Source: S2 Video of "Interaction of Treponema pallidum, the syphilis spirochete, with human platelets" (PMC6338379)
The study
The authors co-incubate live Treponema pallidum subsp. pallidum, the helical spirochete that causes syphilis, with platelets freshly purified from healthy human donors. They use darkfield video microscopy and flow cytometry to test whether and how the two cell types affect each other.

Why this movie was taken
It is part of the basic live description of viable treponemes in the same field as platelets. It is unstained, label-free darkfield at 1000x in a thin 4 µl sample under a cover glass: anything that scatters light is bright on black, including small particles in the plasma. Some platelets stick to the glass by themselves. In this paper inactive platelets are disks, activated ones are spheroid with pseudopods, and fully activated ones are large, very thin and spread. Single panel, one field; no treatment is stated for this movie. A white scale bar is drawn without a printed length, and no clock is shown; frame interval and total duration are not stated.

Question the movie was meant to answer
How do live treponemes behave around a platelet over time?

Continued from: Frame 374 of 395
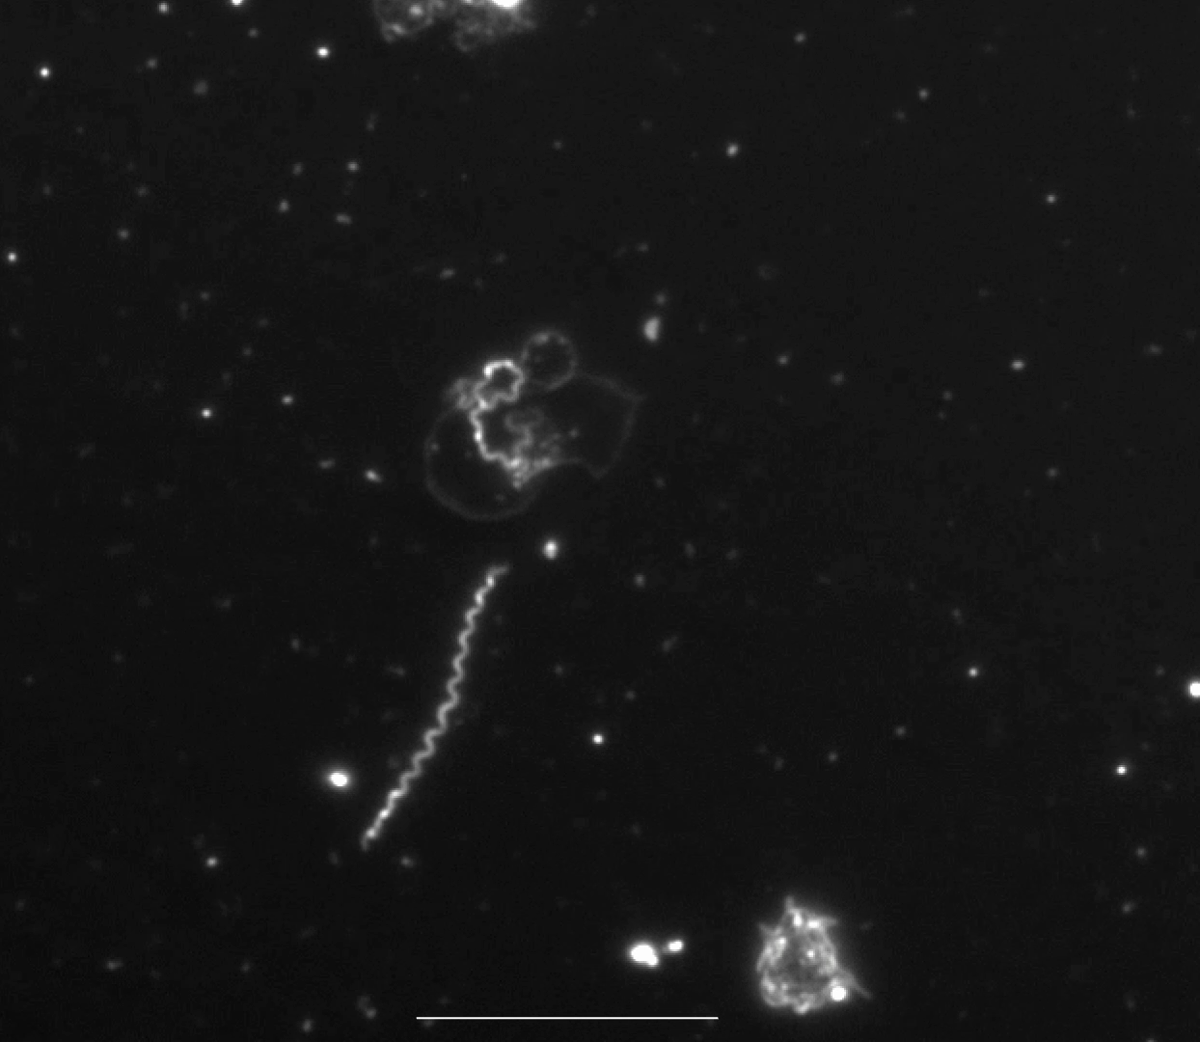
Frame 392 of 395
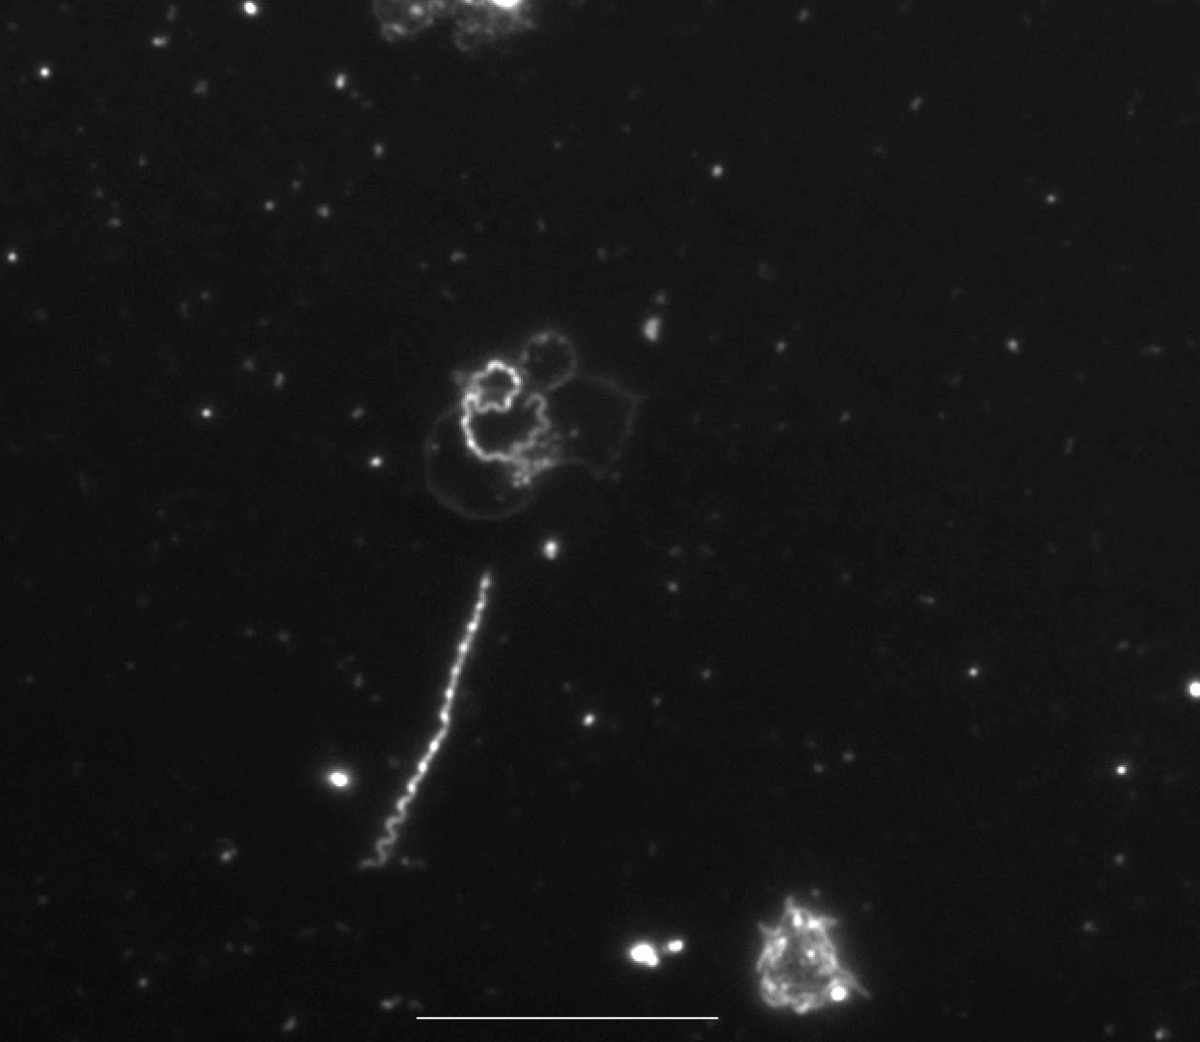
The two treponemes end in different states: one swims free of the platelet, while the other stays looped over it and still flexes. Both ends of the free cell shift outward by about a twentieth of its length, with no matching drift of the plasma particles, so it is still advancing slowly under its own power. At frames 377–386 its near half is beaded and its outer half openly wavy; from 387 the beads reach along the inner two-thirds while the far end stays wavy. This again fits a flat-wave body rolling or twisting under periplasmic flagellar torque, now without a held end.

The second cell's curl beside the granules sharpens from frame 377 and lines up with the bowed neck. By 387 neck and curl trace an open wavy arc from the coil, supporting the idea that the curl is this cell's other end, although the granules hide part of the join. The coil also opens into a clearer ring.

The platelet's lamella and rounded compartment keep their outlines, showing no visible response to either the departure or the continuing contact.

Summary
*T. pallidum* moves by rotating flagella within its periplasm, known from other work, which throw waves along a flexible body. Here two treponemes, first unresolvable in a tangle, stayed active over a fully spread platelet. Times are frame numbers because no clock or interval is given, and many frames repeat the one before.

Through about frame 58 a free arm unfolded, bent and swung while loops stayed over the platelet's centre. From about 61 to 181 that arm shortened into the tangle. A bright patch formed beyond the tangle at 80, and from 97 a wavy end grew out there, passing the lamella's edge at about 118–121. From 97 to 179 the two arms and the gap between them kept one length, within about 2%, so one treponeme was very probably sliding straight across the platelet past the loops of the other.

The arm reached that full length by about 270, its inner end came free beside the granules at 294–296, and by 342 a complete cell of nearly the same length had left. At the end it was still flexing and creeping away, while the second treponeme, wound from loops into a coil with a neck, remained over the platelet. The spread platelet showed no visible response.

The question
The movie answers partly. In this encounter, live treponemes flexed continually and remained over the platelet for most of the recording; one slid lengthwise across it and left. Frames 1–58 show bending while held, 61–296 the crossing, and 324–342 the departure. The last frames show the two outcomes together, so contact can last yet be reversible.

It does not show whether adhesins, entanglement or the glass held them, or whether they prefer platelets. Absolute speeds and contact times are unknown, and one field has no comparison. The platelet was already spread at frame 1, so its steady outline cannot tell us whether treponemes activate platelets.

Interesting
1. One treponeme left while the other stayed coiled. This could reflect different adhesin exposure, or simply disentangling. I am confident of the two outcomes but not the cause. Many timed encounters, with adhesin-blocking antibodies and bare or fibronectin-coated glass, would test it.

2. One treponeme probably passed its whole length through another's loops without being caught, and it advanced more than twice as far per frame while crossing (97–179) as after release (348–387). The platelet may give it traction, as in crawling by *Leptospira* on host cells (PMC7419657). I am fairly sure of the transit, since length was conserved, but less sure of the speeds, because frame timing is uneven and the overlap hides the crossing. Differently labelled live treponemes, imaged in three dimensions with a clock, would test both.

3. Stretches of body switched between open waves and beaded lines, both held and free. *T. pallidum* has regions of planar and of helical wave (PMC6020297), so a flat-wave body rolling would explain it, and I am moderately sure, since tilt or a change of wave form could contribute. Fast through-focus imaging of single cells could measure rolling, and viability-checked flagellar-motor inhibition should stop it if the motors drive it.

